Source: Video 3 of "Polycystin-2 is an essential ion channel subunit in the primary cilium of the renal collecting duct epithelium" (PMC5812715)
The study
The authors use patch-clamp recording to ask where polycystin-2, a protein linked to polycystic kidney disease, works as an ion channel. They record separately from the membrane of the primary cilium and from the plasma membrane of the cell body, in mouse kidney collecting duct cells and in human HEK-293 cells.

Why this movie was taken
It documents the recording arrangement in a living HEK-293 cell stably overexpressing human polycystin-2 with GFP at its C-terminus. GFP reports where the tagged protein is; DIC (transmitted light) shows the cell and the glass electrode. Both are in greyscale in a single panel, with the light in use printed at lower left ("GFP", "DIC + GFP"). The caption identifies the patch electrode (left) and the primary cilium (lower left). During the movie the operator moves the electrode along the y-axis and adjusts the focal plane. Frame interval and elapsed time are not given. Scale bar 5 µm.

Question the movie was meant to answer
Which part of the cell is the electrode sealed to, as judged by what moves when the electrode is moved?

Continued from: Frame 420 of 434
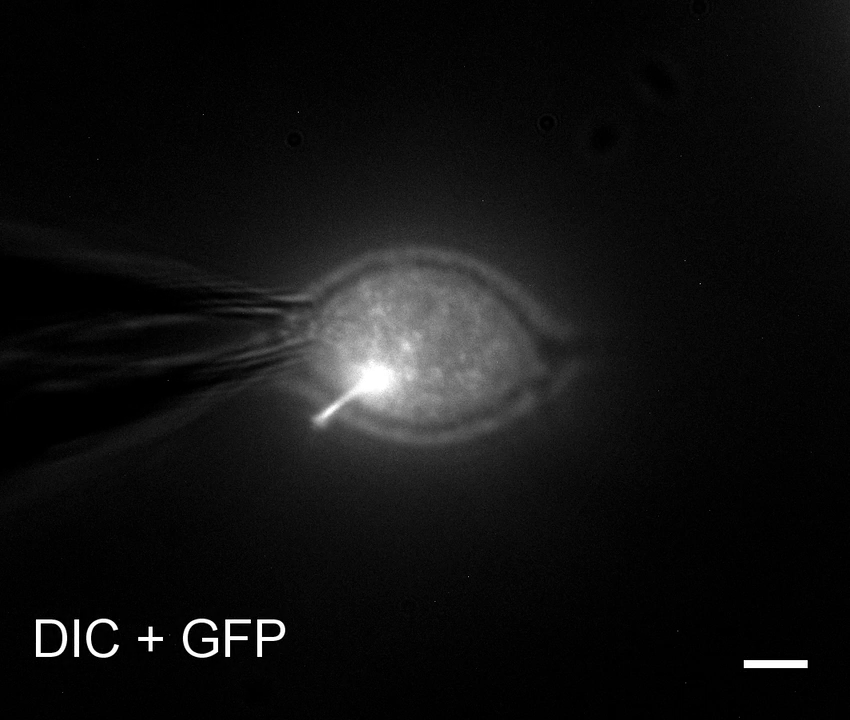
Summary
This HEK-293 cell keeps polycystin-2-GFP in two connected but distinct places: a slender primary cilium, and internal membranes that probably supply it. The cilium, about 4–5 µm long, projects from the bath-facing side and is bright from the first frames (15–30). From frame 15 to about frame 150 the cell shifts unevenly along the y-axis, away from the side bearing the cilium, and by frame 300 it has gone slightly further. By then the ciliary tip has moved about 1.8 µm, a mid-cell punctum about 1.2 µm and puncta over the far side of the nucleus about 0.8 µm.

Focus passes through the cell between frames 165 and 255, showing ER-like patches around the nucleus, a large pool beneath the ciliary base and a thin rim at the cell edge. No transport is visible, and the brightness changes are mainly optical. From frame 315, transmitted light shows the pipette on the cell body's tapered end, with the cilium free. The pipette then moves about 0.15 µm one way, nearly 0.4 µm back (360–390) and partly returns (420), and the near part of the cell follows each time.

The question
The electrode is attached to the plasma membrane of the cell body, not to the cilium. Position shows this: in frames 315–420 the mouth meets the cell's tapered end, about 6 µm from the nearest part of the cilium, whose tip ends freely. Movement supports it: when the glass moves and reverses, the mid-cell punctum follows by roughly 60% of its travel, the cell outlines by about a third and the far process by about a tenth. The ciliary tip is carried along without bending toward the glass. In the study's Video 1, where the pipette holds a cilium, the cilium itself bends strongly with the electrode; nothing like that happens here. The larger shift of frames 15–150 has a similar gradient. A faint strand that later proves to lie within the pipette's outline moves as far as the ciliary tip, so the shift was probably the same kind of pull, although the glass was unseen. Stage drift does not explain either gradient. How tight the seal is electrically cannot be seen.

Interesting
1. A large polycystin-2 pool lies beneath the ciliary base (165–240). It could be a Golgi or recycling store feeding the cilium, as ciliary polycystins are sorted at the trans-Golgi network in renal epithelial cells (PMC4237283), or ER crowded by overexpression. I am confident that it is internal, but not of its identity. Organelle markers, tagging at native expression levels, and bleaching the cilium to watch its recovery would test this.

2. A thin rim of polycystin-2-GFP follows the cell edge (195–240). Some protein may reach the plasma membrane, or ER may lie just beneath it. In other HEK293 work, strong surface staining of tagged polycystin-2 appeared only with a co-expressed, surface-directed polycystin-1 (PMC7728438), which makes me lean toward ER, with low confidence. Surface labelling of an extracellular tag, or TIRF, would separate them, and paired recordings would show whether any surface channels conduct.

3. The ciliary tip moves about one and a half times as far as the middle of the cell (15–300), and the shaft swings by roughly 15°, more than the 3–5° turn of the cell body would give. The cilium may pivot at a compliant base or bend under flow; rigid rotation and hinging at the base have been described in other primary cilia (PMC3555858). My confidence is low, because refocusing changes its projected shape. Fast 3D imaging during calibrated pulls and controlled flow, with a basal-body marker, would test it.

